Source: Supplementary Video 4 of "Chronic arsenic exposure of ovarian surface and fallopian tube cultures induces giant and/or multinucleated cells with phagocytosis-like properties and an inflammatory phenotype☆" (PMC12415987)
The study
The authors keep hTERT-immortalised cultures from the ovarian surface (OCE1) and fallopian tube (FNE1) of one donor in 1 µM sodium arsenite (about 75 ppb) or vehicle for up to six weeks, and compare growth, survival, cell form and gene expression.

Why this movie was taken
It is a vehicle control, OCE1 cells without arsenic, filmed between weeks 3 and 4 of the experiment alongside arsenic-treated cultures. Green is GFP, carried by the immortalising vector; red is Cytotox Red, a dye that enters cells with damaged membranes. Single panel, Incucyte ZOOM, 10x, one image every 30 min; the printed clock runs from day 7, 1:00 to day 13, 18:00. Field 1.70 x 1.27 mm; scale bar 300 µm. In these experiments cells were seeded at 6000 per well in 24-well plates and medium was changed about every three days.

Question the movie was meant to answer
How do the number, shape, behaviour and membrane integrity of OCE1 cells change, if at all, over these days without arsenic?

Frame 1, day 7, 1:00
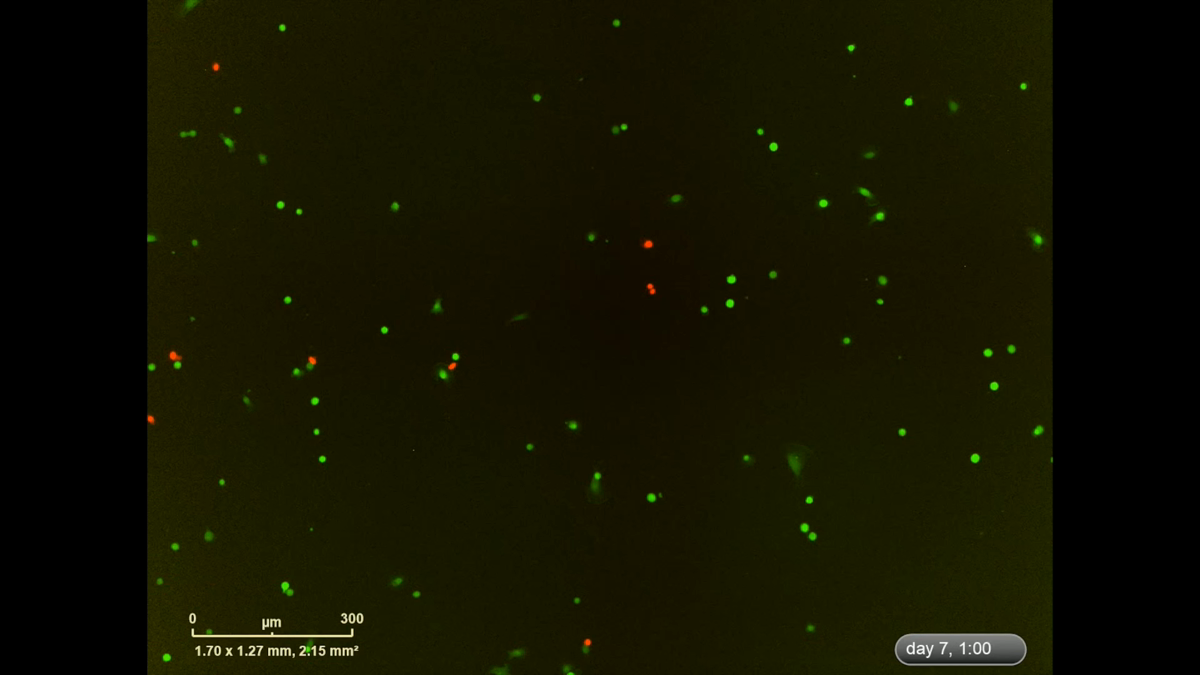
OCE1 cells derive from the ovarian surface epithelium, the simple mesothelium-like layer that covers the ovary and, in vivo, closes the wound left by ovulation. hTERT maintains their telomeres, so they can keep dividing through weeks of culture. On plastic, such cells attach through integrins, spread by actin-driven protrusion, migrate and proliferate until neighbours crowd them. GFP from the immortalising vector reports cell bodies, while Cytotox Red enters and binds DNA only once the plasma membrane fails. Arsenite, which attacks protein thiols and provokes oxidative stress, is absent here, so this culture sets the baseline for growth, form and death.

The population now looks freshly replated and is only beginning to attach. Roughly 80 GFP-positive cells lie scattered, close to the 70 or so expected in this area from 6000 per well. Most are compact spheres about 15 µm across, far too many to be mitotic, and they exclude the dye, so they are probably unspread rather than dead. A minority have flattened into dimmer wedges or spindles, as expected when cytoplasm thins during spreading. About nine dye-positive bodies show little GFP, consistent with cytosol leaking from ruptured cells, perhaps casualties of detachment and handling.

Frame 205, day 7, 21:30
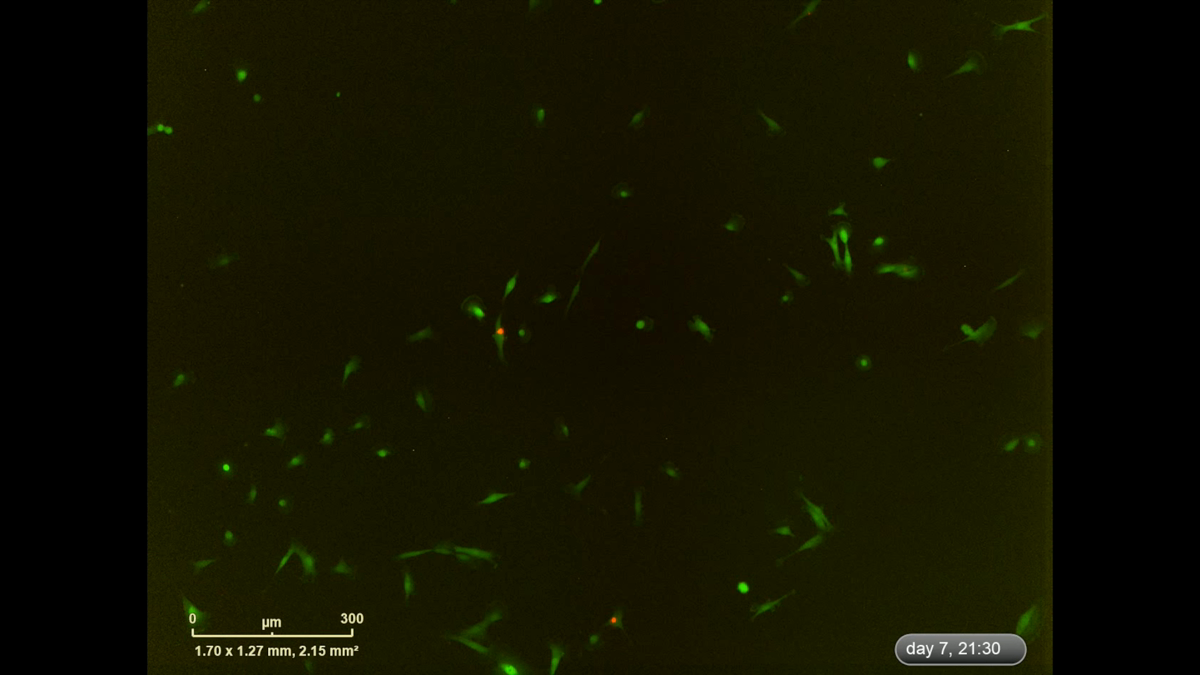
The OCE1 cells have completed most of their attachment and become a sparse, motile population, which supports the reading that the early spheres were living, unspread cells. Most had flattened within about six hours, and the later change is mainly elongation and wandering. Spindles with long tails, and bodies fringed by dim, fan-like lamellae, suggest actin pushing the front while adhesions and myosin retract the rear. With few neighbours, junctions cannot yet hold the cells in a sheet.

GFP-positive cells dip from about 80 to just over 60 by 4:30–7:30 and are back to about 85 now. The dip probably combines unattached spheres drifting off with cells too thin to register, and the recovery adds some early division or migration. A bright rounded doublet, present from 13:00, has separated into two cells by 16:30, probably a division. Net growth is still negligible, as expected during recovery from replating.

Dye-positive bodies have fallen from about nine to two. Several vanish or change place within the first hour, so they were loose. Others travelled with living cells, presumably stuck to or engulfed by them. There is no wave of new membrane failure.

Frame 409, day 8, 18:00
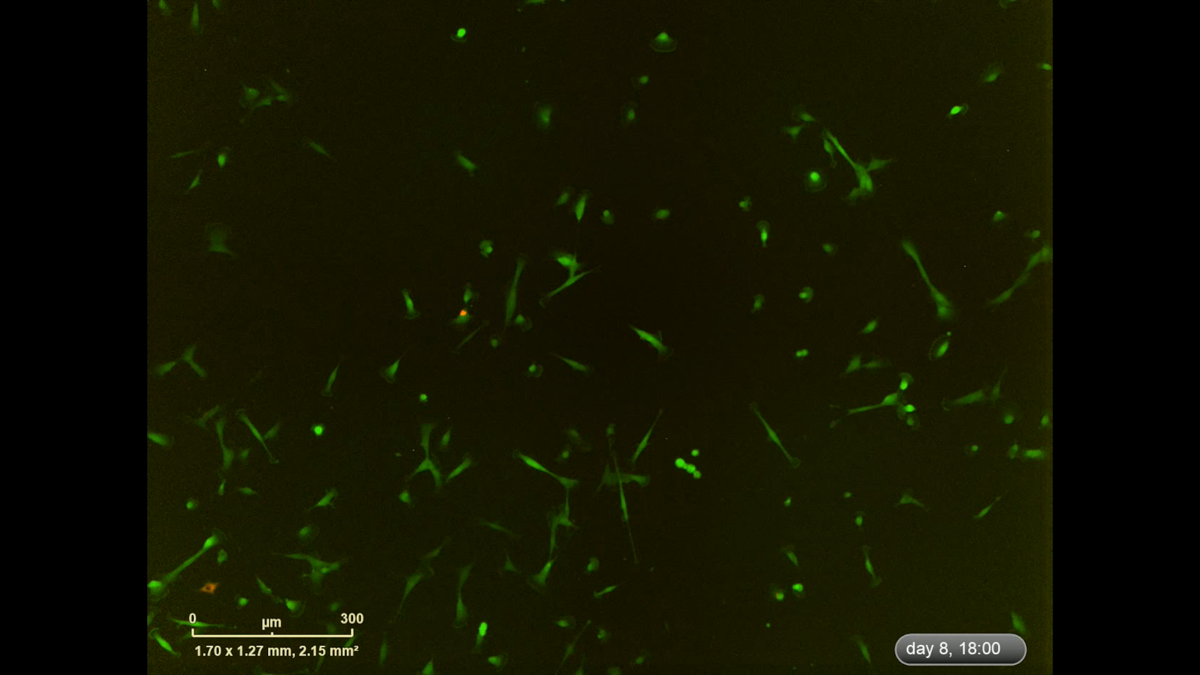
The OCE1 cells have left the recovery lag and entered net growth: GFP-positive cells rise from about 85 to roughly 160 in 20.5 hours, a doubling time close to one day. The area covered by GFP doubles too, so this is not just brighter or more spread cells. Bright, rounded pairs appear repeatedly and most do not persist, as expected when cells loosen adhesions for mitosis and daughters respread. Division is therefore the likely main source, though migration across the field edges may contribute.

Between divisions, cells keep crawling and exchanging neighbours. Some stretch beyond 150 µm, with a broad front and thin tail, probably because protrusion outpaces rear detachment. Contacts are loose and transient, with no sheet yet.

One rounded pair, seen from 4:30, stays in about the same place and becomes a chain of about five, far outlasting mitosis. They exclude Cytotox Red, so they are intact but poorly spread; they may be dividing without respreading or collecting neighbours.

Only two or three dye-positive bodies are present. One has travelled with living cells throughout, while a newer, angular one probably marks a spread cell that lost membrane integrity. Death remains sporadic and well below growth.

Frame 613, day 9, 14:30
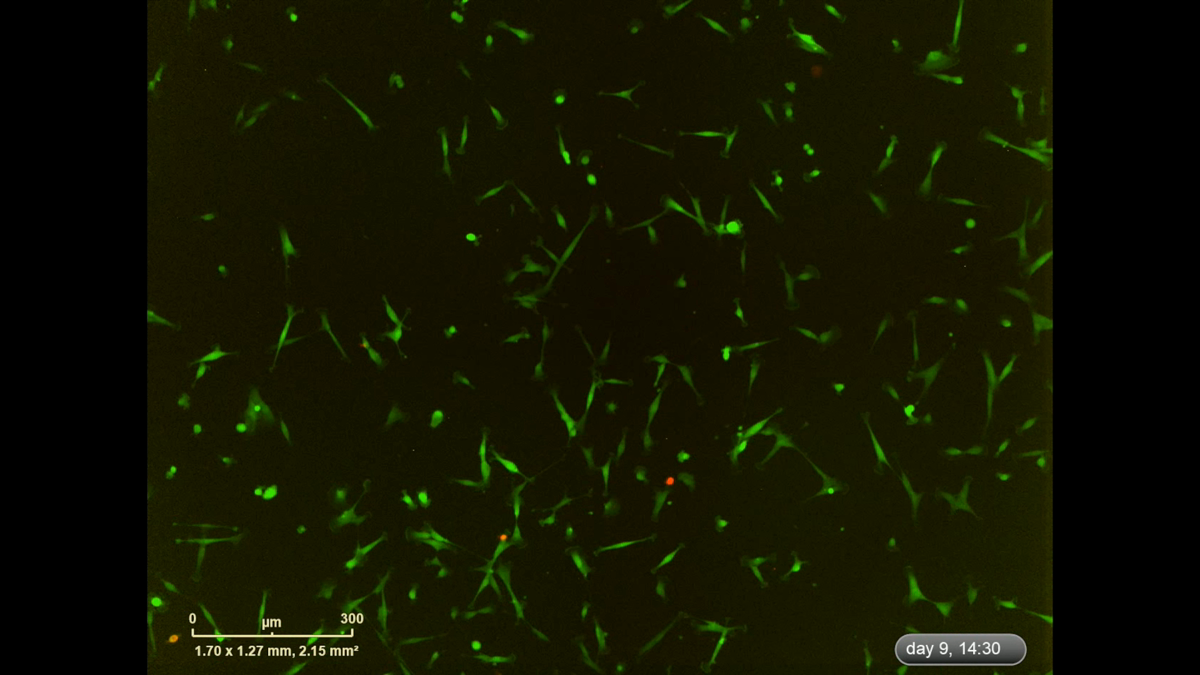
The OCE1 population is now in sustained proliferation: GFP-positive cells rise from about 160 to roughly 250 in 20.5 hours, implying a doubling time near 1.3 days if migration across the field edges balances out, slightly slower than on day 8. Bright rounded singles and pairs keep appearing in new places, consistent with repeated mitoses.

More cells are narrow spindles or forked forms. Neighbours touch and separate instead of forming cobblestones, so motility probably still outweighs cell–cell adhesion at this density. E-cadherin was undetectable in six other immortalised human ovarian surface lines (PMC11874562), so weak junctions would not be surprising here, but this movie does not report cadherins.

The rounded chain has broken up. A compact dye-positive body appears about 35 µm from it at day 8, 23:30, fully stained in the first image and without GFP, while the chain itself still excludes dye. It could be a member that died and detached within half an hour, or debris that drifted in. The remaining rounded cells dwindle to one by 4:00, probably by respreading.

Membrane failure remains low, at about four or five dye-positive bodies. One still rides on living cells but looks smaller, compatible with engulfment and digestion. The angular one shifted by tens of micrometres before becoming compact; neighbours may have dragged it, or it was not fully dead when first stained.

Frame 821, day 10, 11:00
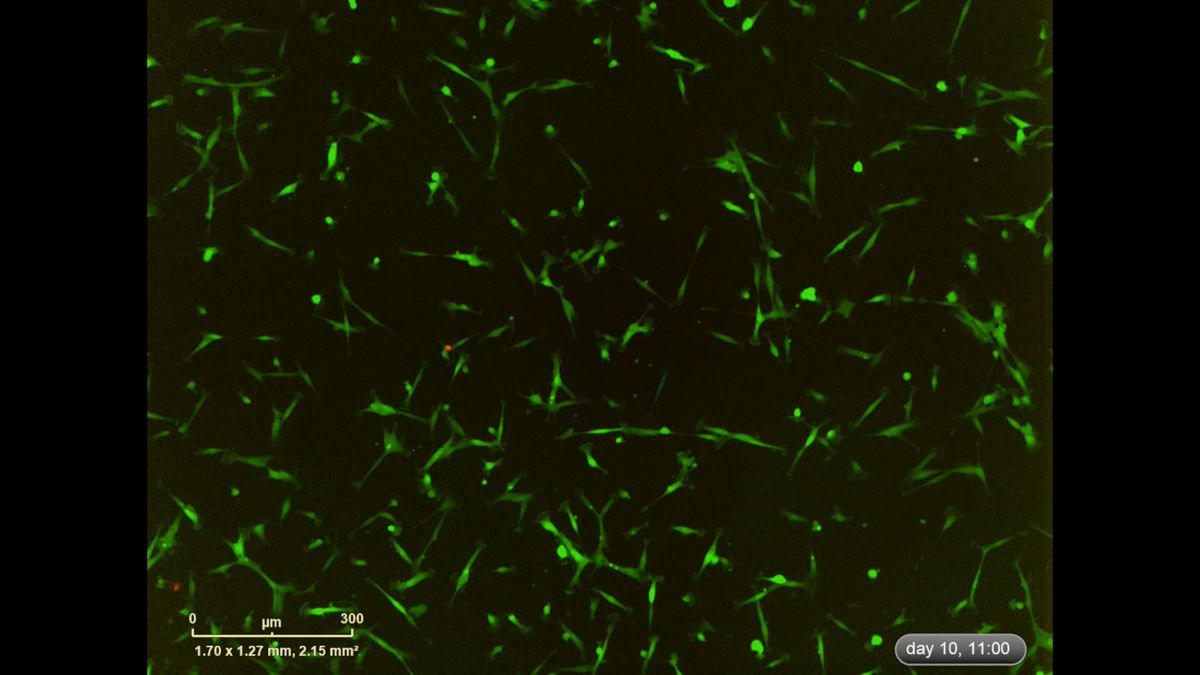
The OCE1 population keeps expanding and spreads into open ground. GFP-positive cells rise from about 250 to roughly 360 in 20.5 hours, a doubling time of about 1.7 days, so growth continues but is slowing from the one-day doubling of day 8. Bright round singles and doublets keep appearing and dispersing, as expected of mitosis and respreading.

The formerly sparse regions fill as motile cells disperse, perhaps helped by contact-induced repolarisation. More cells now meet tip to tip in branched strings, including one over 400 µm long, but these re-form within hours, so adhesion remains temporary and no epithelial sheet has formed.

Only two dye-positive bodies are evident, so membrane failure has not risen with density. If it is the same object throughout, the carried body moved almost 400 µm and at times lay beside cells rather than within one, which weakens the engulfment reading and favours surface attachment. One knobbly, dye-negative cell near the centre may be blebbing, possibly in early apoptosis.

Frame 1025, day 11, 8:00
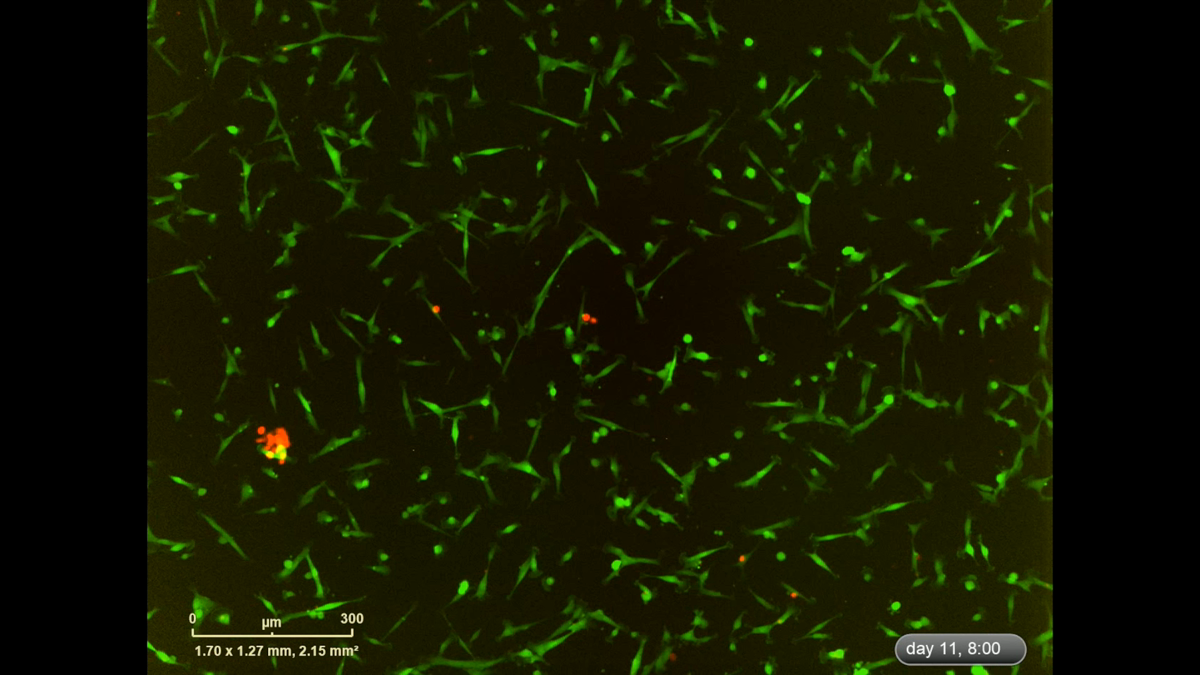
The OCE1 population keeps growing, though more slowly: GFP-positive cells rise from about 360 to roughly 460 in 21 hours, a doubling time of a little over two days, and rounded singles and pairs still come and go. Living cells cover the surface more evenly as separate spindles. The long string has dispersed, so crowding has yet to impose a stable sheet.

A clump of dye-positive bodies about 65 µm across arrives between day 10, 17:30 and 18:30, where only scattered spread cells had been. A dye-positive pair near the centre and other stained bodies appear in the same hour. The 18:00 image is the only one missing from the series, and the field has shifted by about 30 µm across the gap, so the plate was probably taken out, perhaps for the three-day medium change. Dead cells stirred up elsewhere in the well and settling here explain this far better than a sudden local die-off, which no earlier gathering or rounding announced.

A living GFP-positive spindle already lies under or over the clump when it lands, and others touch it later. Between 1:30 and 5:00 it moves about 130 µm, then returns part of the way to end some 70–90 µm from its 1:00 position, so cells probably tug it. Neighbours keep their spread form and exclude dye, so membrane failure is not spreading.

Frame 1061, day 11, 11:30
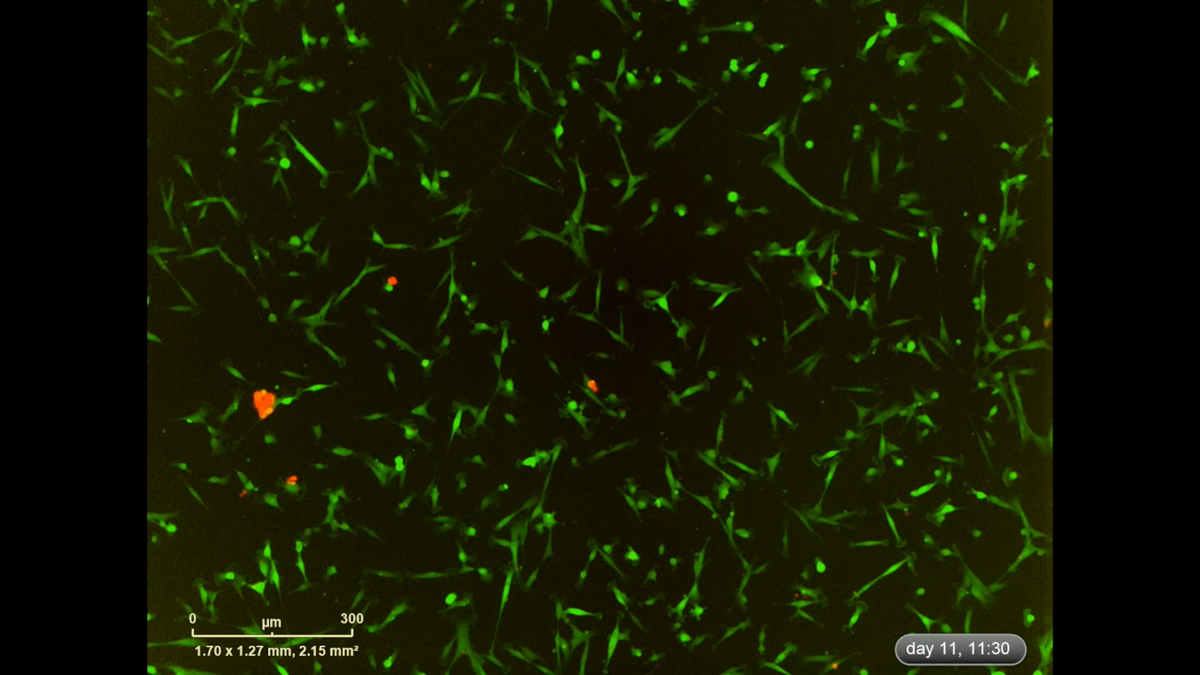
Living OCE1 cells are now dispersing the dead material among them, which strengthens the tugging explanation. The dye-positive clump shifts about 75 µm and tightens. By 9:00 a bright GFP-positive cell stretches from its edge, and by 10:30 a small dye-positive fragment lies apart beside living cells, later reaching about 150 µm from the clump. A motile cell probably pulled it free. The strong GFP overlap is gone by 9:30, so departing living cells explain at least part of it, though leakage from dying members remains possible.

Other dye-positive bodies also move, mainly in bursts, as expected when protrusion and tail release alternate in their carriers. New membrane failure remains rare.

Growth over 3.5 hours falls within counting error, but rounded doublets still appear, consistent with division. One bright body becomes a beaded chain, then compacts without taking up dye: perhaps blebbing around cytokinesis, or several poorly spread cells.

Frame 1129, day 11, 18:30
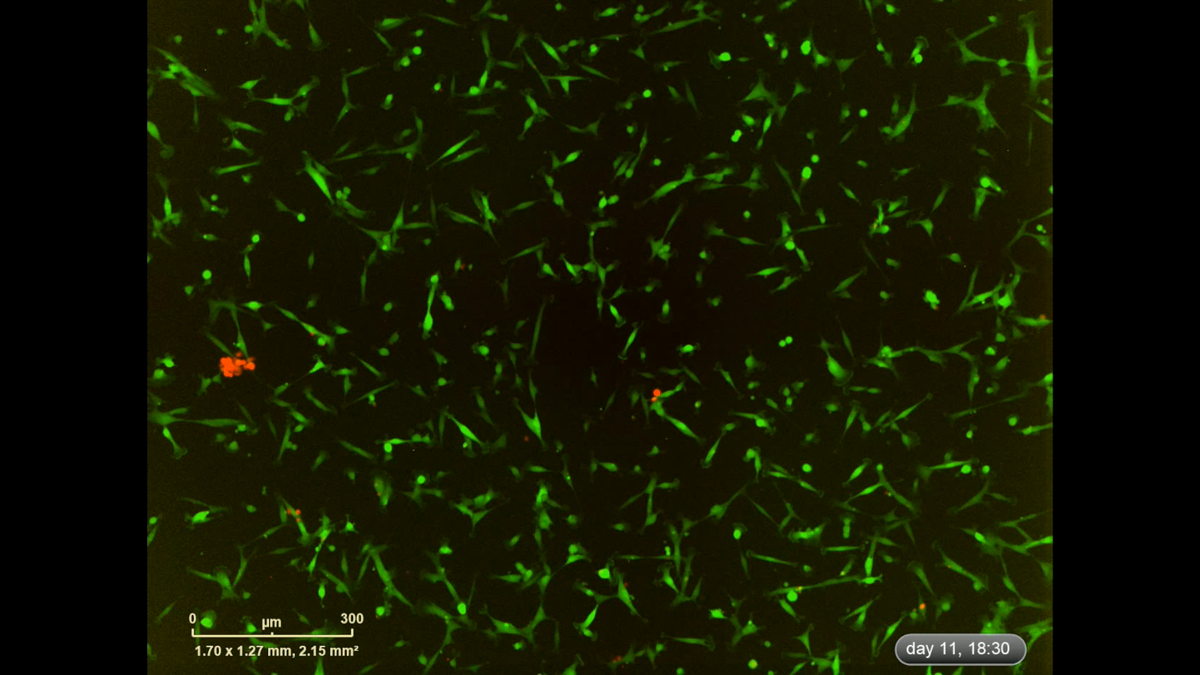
Living OCE1 cells are breaking up and carrying away remains of dead ones, while the population keeps its motile, spindle-shaped form. Within about an hour the compact clump loosens into a grape-like cluster of dye-positive spheres. It shifts some 30 µm by 12:30, stays nearly still until about 18:00 apart from movements no larger than the field's own drift, then moves some 40 µm in the last half hour, ending about 85 µm from where it began. Long rests and short pulls fit traction by whichever neighbour happens to attach. A GFP-positive cell overlaps its edge at 16:00 but no longer does at 17:00, which favours visiting cells over members losing GFP.

One separate dye-positive body comes to ride a spindle cell by 16:00 and looks smaller by 17:00; only faint specks remain nearby at 18:30. That revives engulfment and digestion for this body, though fragmentation, detachment or dye loss could look similar. The central pair, by contrast, travels about 120 µm without obvious shrinkage.

Other faint specks are mostly smaller than nuclei, so they are probably debris rather than new deaths. Rounded doublets still suggest division, but growth over seven hours is small beside the counting error.

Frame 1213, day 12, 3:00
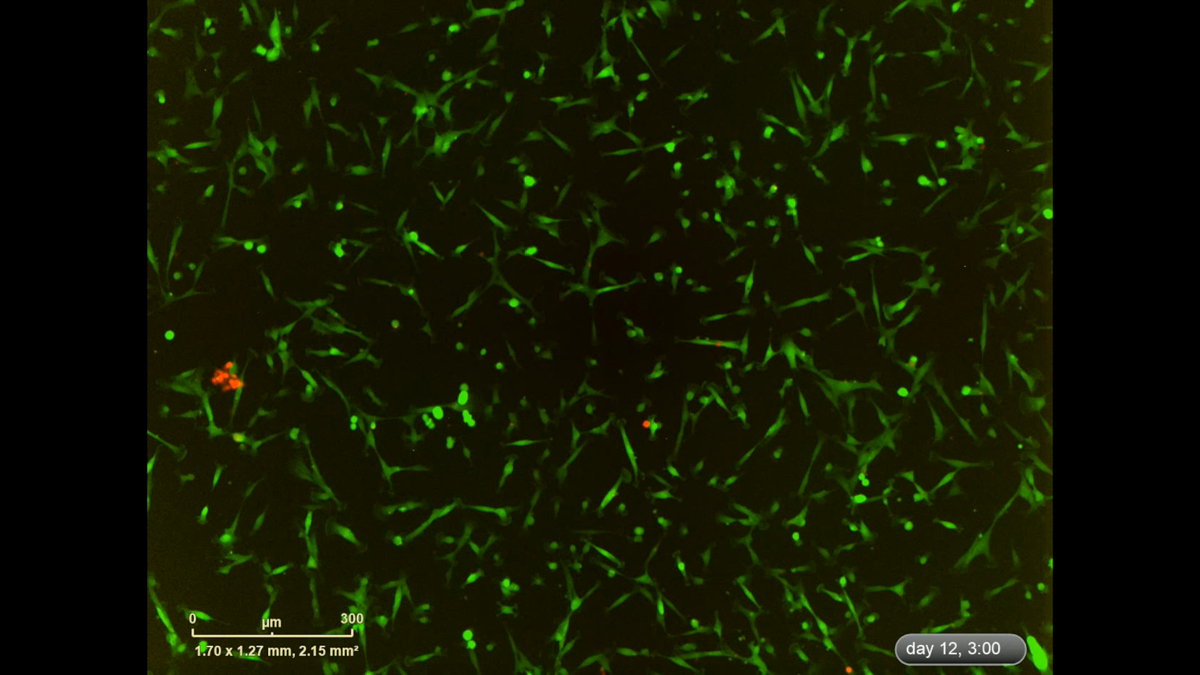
The OCE1 population continues to divide and migrate without forming a sheet. A local cluster of six to eight bright, rounded cells and doublets below the clump's level, toward the centre, stands out at 3:00. Similar groups appear nearby at 22:30 and 1:30, with fewer round cells at 0:00, and none take up dye. Successive mitoses, perhaps in related cells with similar cycle timing, would explain this, but poorly spread cells could contribute. Any overall growth over 8.5 hours is still within counting error.

Living cells keep handling the remains. One pair of small dye-positive bodies rides a spindle cell, then merges into a single spot that overlaps bright GFP from 0:00. It ends roughly 175 µm from its start, fainter. That fits engulfment, though a cell lying over or under it would look the same. The central pair becomes one compact body by 22:30, so its partner was lost or pulled away.

The large clump only rearranges, ending some 30 µm away, with GFP again overlapping it. Neighbours exclude dye, so new membrane failure stays rare.

